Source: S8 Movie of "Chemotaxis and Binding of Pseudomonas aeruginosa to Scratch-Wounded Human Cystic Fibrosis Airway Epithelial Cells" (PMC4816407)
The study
The authors grow human cystic fibrosis bronchial epithelial cells (CFBE41o-) as confluent layers on coverglass, add P. aeruginosa, scratch the layer with a needle in the field of view while recording, and compare bacterial strains and bathing solutions.

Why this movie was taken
It tests a PAO1 mutant, PAO1ΔcheYZABW, lacking the chemotaxis signalling genes cheY, cheZ, cheA, cheB and cheW (about 2 bacteria per epithelial cell). Single panel, DIC overlaid with confocal fluorescence. Green: bacteria stained with Syto 11. Blue: fura-2 loaded into the epithelial cells, used to identify intact cells; with the excitation used, its signal falls when cytosolic calcium rises. Red: propidium iodide in the bath, which stains nuclei of dead or leaky cells. 20x objective, focused about 2–5 µm above the cell layer. Recording starts before the scratch. The methods give one image set every 20 s; the file has 60 frames, but no clock or scale bar is visible in the frames supplied, so total duration is unsure.

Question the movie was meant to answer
How do bacteria without these chemotaxis genes move and distribute over the epithelium before and after a scratch wound?

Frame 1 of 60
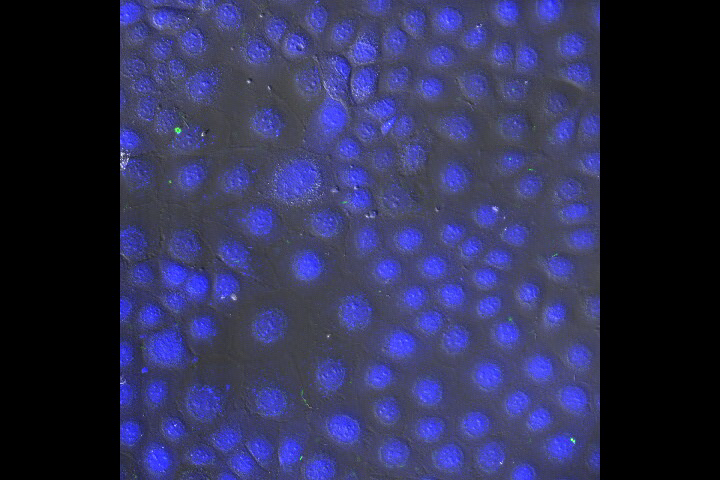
The epithelium is an intact, resting CFBE41o- layer, and the bacteria over it are few and scattered. Nearly every cell retains fura-2, strongest over the thick, domed nuclear region and faint in the thin periphery, partly because focus sits just above the layer. Cell-to-cell differences in brightness probably reflect dye loading and cell height as much as calcium. No nuclei show propidium iodide, so there is no sign of leaky membranes.

Only a dozen or so Syto 11-labelled bacteria or small groups are evident, far below two per cell; most are probably swimming in the fluid outside the focal plane. Some signals are compact spots, perhaps settled bacteria, while others form broken, curved tracks, as expected if a bacterium swam during image acquisition. They favour no particular region.

In wild-type P. aeruginosa, receptors coupled through CheW control the kinase CheA, and phosphorylated CheY changes how the polar flagellar motor switches direction; CheZ and CheB help terminate and adapt the signal. Without these proteins the flagellum should still turn, but swimming should not be biased along gradients. A scratch will release cell contents and expose damaged cells and matrix, testing whether bacteria gather there without this steering.

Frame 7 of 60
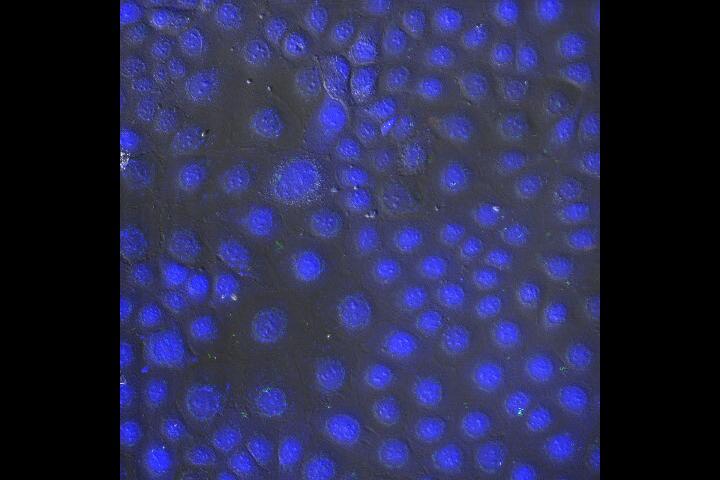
The epithelium is still at rest and unwounded. Its cells hold their positions, and fura-2 stays steady apart from slight flicker, so there is no sign of a calcium wave or of dye leaking out. Two faint propidium iodide smudges are new in this frame, but neither fills a nucleus; they are more likely drifting material than dying cells.

The bacteria turn over continually: most short, broken Syto 11 tracks appear in one frame and are gone from that place in the next, as expected if cells swim through a thin focal plane. They remain sparse and gather over no particular cells, a useful baseline.

I suggested earlier that the compact spots might be settled bacteria, but the two brightest moved: each crept across neighbouring cells in roughly the same direction, one leaving the field. Their slow, shared heading suggests weakly motile bacteria or small clumps carried by fluid, rather than chemotaxis.

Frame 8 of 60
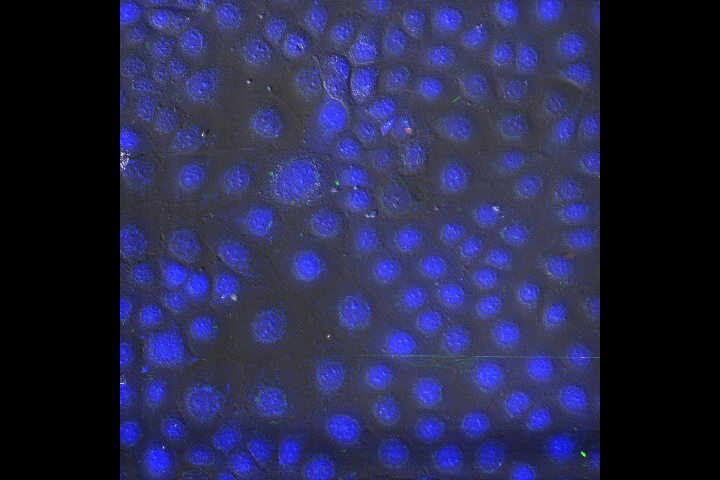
The epithelium is still intact and unresponsive. Cells on both sides of the new thin line keep their positions and their fura-2, so the layer has not been cut and no calcium wave has started. That line, which follows the scan direction, is probably a momentary optical or mechanical disturbance rather than a row of bacteria. With the darkening near the lower edge, it may mean the needle is being brought in, but no needle is visible.

The bacteria remain sparse and keep turning over. The bright cluster lying over one cell has gone, another bright spot has appeared elsewhere, and a straight Syto 11 streak suggests a swimmer crossing the focal plane. No cell is attracting a group.

A compact propidium iodide spot now lies among the crowded cells, but it is smaller than a nucleus. If it and the other faint smudge are those seen before, both shifted in a similar direction, supporting drifting debris over dying cells.

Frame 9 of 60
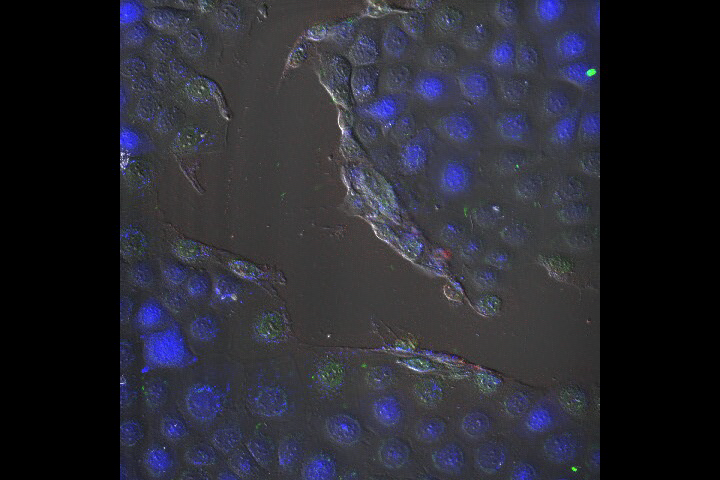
The needle has torn through the epithelium, leaving a broad, branching strip of bare substrate. Cell sheets along one side have been peeled back and piled into a folded ridge, while stretched edge cells trail thin strands where they were pulled from their neighbours.

Fura-2 has dropped in many cells, including intact-looking ones several rows from the wound. This is probably a calcium wave; in other epithelia, ATP from broken cells and gap-junction signalling spread such waves. It is patchy, since some cells near and far stay bright. Edge cells may instead have leaked dye, and later recovery would separate the two. Propidium iodide marks only small patches along the torn edges, so nuclear staining has barely begun.

Some edge cells show faint, speckled Syto 11-channel signal over their nuclear regions, perhaps stray dye entering damaged cells rather than attached bacteria. Distinct bacteria remain sparse, with the two brightest spots away from the margin, so no gathering is evident yet.

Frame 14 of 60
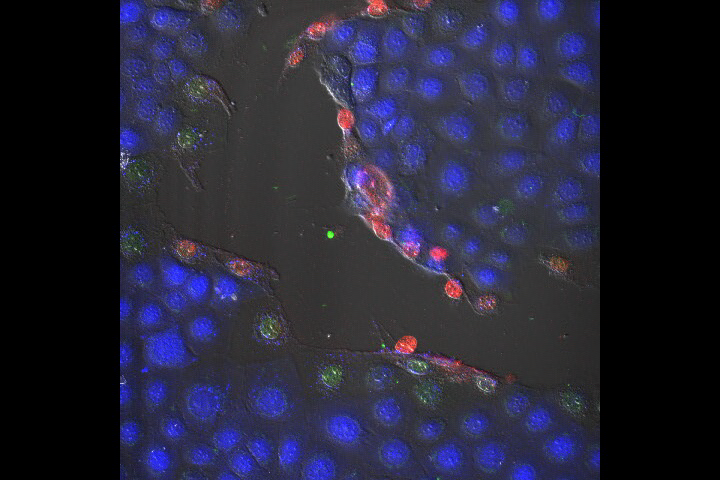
The surviving epithelium is clearing its calcium signal while mechanically ruptured edge cells die. Fura-2 returns cell by cell over several frames, including in cells dim after the scratch, which supports a transient calcium rise; leaked dye could not come back. Pumps have probably returned calcium to the stores and out of the cell.

Many margin cells never regain fura-2. Propidium iodide builds up in their nuclei over successive frames, fastest along the folded ridge, though some ridge cells still hold fura-2. Other fura-2-depleted cells have Syto 11-labelled nuclei but little propidium iodide. Two edge cells pass from that state into propidium iodide staining, so probably stray Syto 11 binds nuclear DNA first and propidium iodide follows as the membrane becomes leakier.

The mutant bacteria do not gather at these dying cells. Short tracks remain scattered, and one bright clump touched the ridge, then moved away over bare substrate, more like drift than attraction. The gap has not begun closing.

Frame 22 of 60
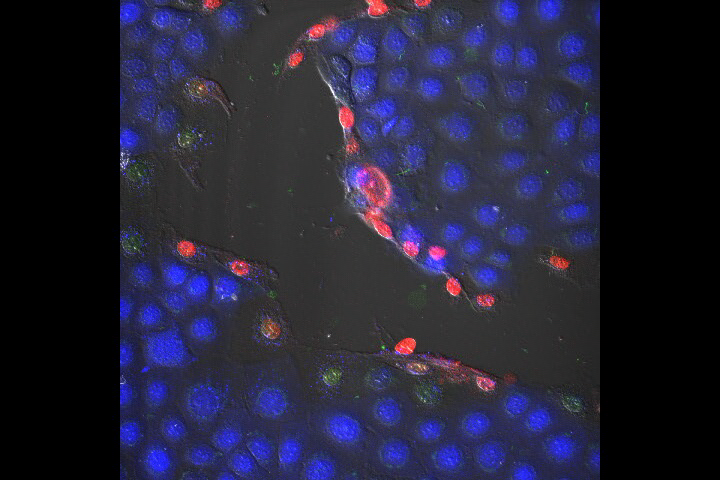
The margin cells that never recovered are dying, while the surviving layer finishes its calcium recovery. Propidium iodide nuclei along the ridge have become brighter and more uniform. Several nuclei with mainly Syto 11 signal, including two in the lower torn edge and one nearby, gained propidium iodide gradually as Syto 11 faded slightly. This strengthens the two-step reading: as leaks worsen, propidium iodide probably displaces Syto 11 on DNA, as it does the related dye SYTO 9 (PMC6482146). Other margin nuclei have not switched, so they are probably less leaky. Fura-2 has returned in the slow intact cells too, nearly all within about one cell row of the wound, behind the ridge tip and along other margins. Cells nearest the injury probably received more calcium or clear it more slowly.

Mutant bacteria remain sparse over both intact cells and bare substrate. Short tracks recur beside one dying edge cell, and a compact spot stays by a torn strand, suggesting local trapping or attachment rather than wound-wide recruitment. Bright clumps over the gap blur into faint discs before fading, as expected if they drift out of focus. The gap is not visibly closing.

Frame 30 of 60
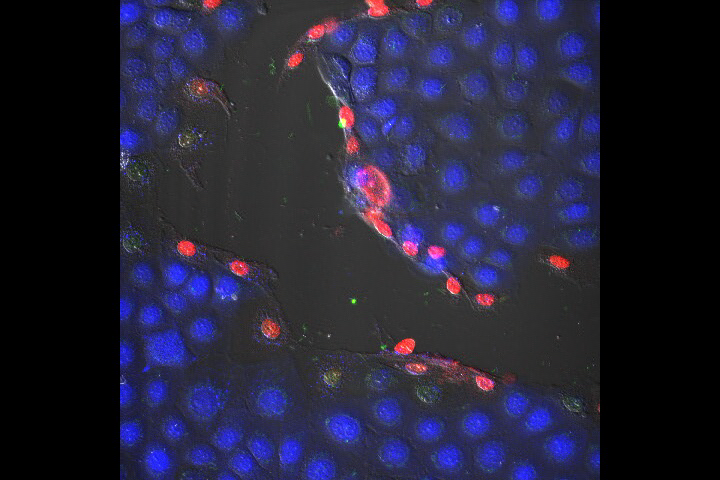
The wound is now in a slow phase: the surviving epithelium holds steady fura-2, while individual margin cells keep losing membrane integrity. Propidium iodide gradually overtakes Syto 11 in several edge nuclei on both lower and outer margins. Two that were mainly Syto 11-labelled are only now becoming mixed, while others barely change. This staggered timing probably reflects how badly each membrane was torn, and the order supports the two-step reading.

The mutant bacteria still do not flock to these dying cells. One bright clump has stayed on a dead ridge nucleus for the last six frames, barely shifting, so damaged cells can probably hold bacteria by adhesion without chemotaxis steering. A second clump came from over the intact epithelium behind the ridge and, blurred above the cells, is passing over the ridge without stopping. Bacteria also persist at the torn strand and upper edge cell. Over bare substrate, a blurred disc apparently sharpened into a compact clump that moved, on average, about half a nucleus length per frame, ignoring nearby dead cells. That is far slower than typical P. aeruginosa swimming and fits passive drift. The gap remains open.

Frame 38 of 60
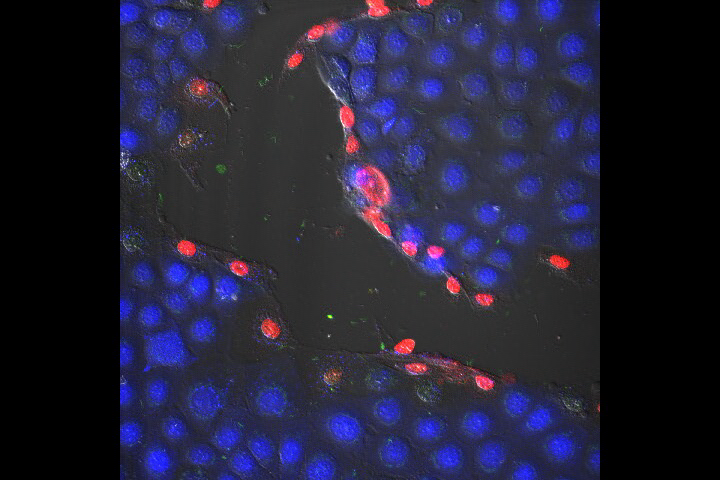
The damaged margin cells are still becoming leakier, at different rates, behind an epithelium that has settled. Fura-2 stays steady in the intact cells. Propidium iodide has clearly gained on Syto 11 in two slow nuclei, one on the lower margin and one in an isolated outer cell, while several neighbouring Syto 11-stained nuclei have barely changed.

The mutant bacteria still do not accumulate in the wound. The bright clump on the ridge nucleus was gone by the next frame, so that dead cell held it for about two minutes at 20 s per frame but did not keep it. The blurred disc that had passed over the ridge is a different clump; it crossed much of the gap, sharpening and blurring again, while the lower clump crept more slowly in a broadly similar direction. A small fura-2-positive fragment also moved this way, strengthening the case for fluid drift; the speed difference may reflect slower flow near the substrate. Bacteria persist at the torn strand, while a wavy Syto 11 track recurring near the upper edge shifts gradually, perhaps a wobbling, loosely held cell. The gap has not closed.

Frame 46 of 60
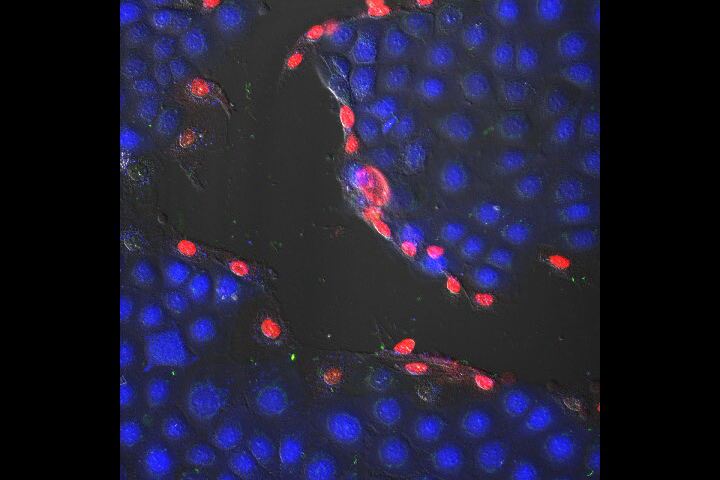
The damaged margin cells keep losing membrane integrity while the intact epithelium stays quiet, with steady fura-2. Propidium iodide has pulled further ahead of Syto 11 in the two slow nuclei, and another on the outer part of the lower margin is now starting the same switch. Some round swellings stand out more clearly along the torn edges, probably blebs where membrane has come free of its cytoskeleton.

The mutant bacteria still do not collect at these cells. The upper clump kept its heading and blurred out of view near the opposite margin. The lower clump crossed to the lower margin in short steps that shrank as it arrived, as expected if flow weakens beside the cell edge or the clump began to catch on it; homing is not needed. A Syto 11 spot lay on one dead nucleus in a single frame, and two more lie near the isolated dead cell, too few and too brief to show recruitment. Bacteria persist at the torn strand, and the gap remains open.

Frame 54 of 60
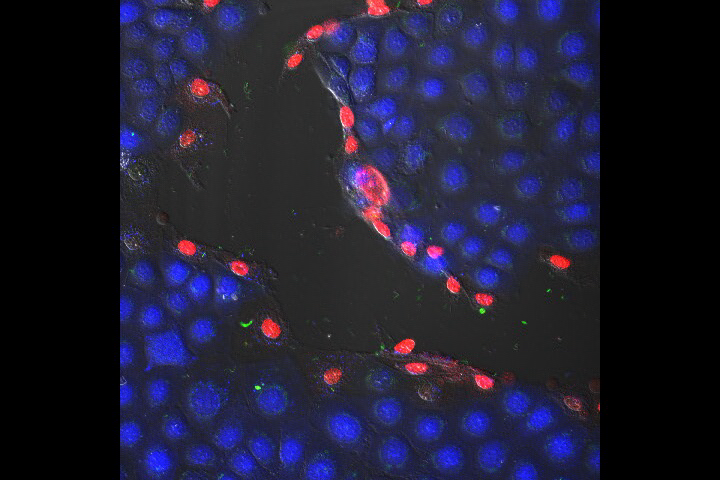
Fluid drift still explains most of the conspicuous bacterial movement, and dead cells do not hold the clumps. The lower clump crept along the torn margin, then took larger steps over the intact epithelium. Any catching at the edge, as I suggested earlier, was therefore brief. A blurred disc crossed the bare substrate, sharpened into a curved Syto 11 body and passed the margin cell's propidium iodide-stained nucleus. Another clump entered the gap from the side and moved steadily on a similar heading; it now lies beside a dead cell at the ridge tip, but contact in one frame does not show capture. Small bacteria near the isolated dead cell remain few, while those at the torn strand persist.

Leakage keeps progressing in the slow margin cells: propidium iodide now dominates two nuclei that were mixed, and the outer lower-margin nucleus has gained more. The intact cells hold fura-2 steadily, and the gap is not visibly closing.

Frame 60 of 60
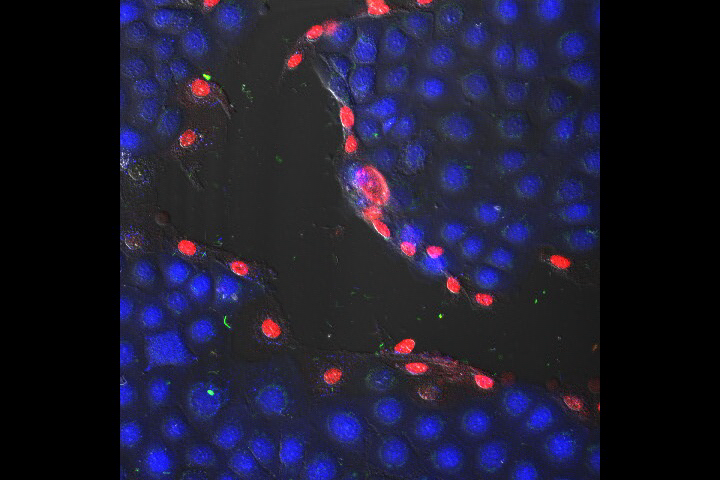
The torn epithelium ends the recording still open, with damaged cells leaking and few mutant bacteria attached to them. Propidium iodide has all but replaced Syto 11 in one lower-margin nucleus and risen further in the outer one, while intact cells keep steady fura-2.

The clump beside the ridge-tip cell left at once and slowed over bare substrate, so that contact was not capture. The lower clump drifted onto an intact cell. The curved body crept on while changing bend and orientation, probably as a hinged chain of bacteria. A bright clump appearing near the upper ridge apparently crossed the gap in large steps, then stayed beside a dead outer cell for the last four frames. That abrupt stop suggests adhesion, but an earlier clump held a ridge nucleus for six frames and still came off, so lasting attachment is not shown.

Overall, this mutant meets damaged cells mainly by drift or undirected swimming, with occasional sticking and no wound-wide gathering. Attributing that to lost chemotaxis requires comparison with wild type.

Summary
CFBE41o- cells form a continuous layer that retains fura-2 and excludes propidium iodide, while sparse PAO1ΔcheYZABW pass through the fluid above. At 20 s per frame, an interval the file does not confirm, the needle cut the layer between frames 8 and 9, about 2.7 min in. Some cells were dragged into a folded ridge and bare substrate was exposed.

Fura-2 fell in most surviving cells, to a median of about 30% of baseline, including cells several rows from the wound. It recovered cell by cell: most of the dimmed cells were largely back by frame 14, within 2 min of the cut, and stragglers by about frame 30, so these cells probably had a transient calcium rise and then cleared it. Torn margin cells did not recover. Propidium iodide entered their nuclei at different rates, some still filling between frames 46 and 60 (about 15–20 min).

Most conspicuous bacterial clumps crossed the gap slowly on similar headings, as expected for fluid drift. A few bacteria stayed at a torn strand, one clump held a dead ridge nucleus for six frames before leaving, and another stopped beside a dead cell near the end. The gap did not visibly close.

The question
Before the scratch (frames 1–8), the mutants were sparse and turned over continually, favouring no cells. Afterwards (frames 9–60), they stayed scattered over intact cells, bare substrate and damaged cells. Small bacteria rose late and only modestly in one arm of the gap, near the isolated dead cell (about 5 per frame in frames 15–38, 10 in frames 55–60), and stayed level elsewhere over bare substrate. They do not cluster on dying cells. Most contacts were brief, with local persistence at the torn strand.

In the study's wild-type movie (S1), by contrast, bacteria in the wounded part of the field rose from about 20 to nearly 500 per frame within about seven frames of the scratch, packing along the torn edge. So the movie shows no wound-directed gathering of the wild-type kind. It remains one recording: 20 s sampling cannot follow swimmers, the thin focal plane misses most bacteria, and drift dominates the visible clumps. The wild type carries GFP rather than Syto 11, so blaming lost chemotaxis still needs identically labelled wild-type and complemented strains, with swimming speeds checked.

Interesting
1. The calcium response is patchy: in frame 9, bright and dim fura-2 cells lie side by side, with no clear trend with distance from the wound. Recovery is different: nearly all the slow cells lie within about one row of the edge. Neighbours may differ in ATP receptors or gap-junction coupling, while edge cells may take in more calcium. I am confident of the pattern, less so of its cause. Test with ratiometric fura-2, apyrase and gap-junction blockers.

2. Several margin nuclei carry Syto 11 first, then propidium iodide over minutes (frames 9–60). Leaks may worsen gradually, leaving time for repair. I am confident of the order, but dye competition (propidium iodide replaces the related SYTO 9 on DNA, PMC6482146) or slow diffusion could set the pace. Test with graded-size dextrans, Syto 11 omitted, and varied extracellular calcium, which membrane repair needs.

3. Bacteria persist at one torn strand (frames 22–60), and a dead nucleus held a clump for about two minutes. P. aeruginosa is known to bind apoptotic and necrotic cells (PMC5158079), so damaged cells or exposed matrix may trap bacteria without chemotaxis. I am unsure, because numbers are small and settling could explain it. Test with pilus and flagellar mutants, inert beads, matrix-coated cell-free glass and controlled flow.

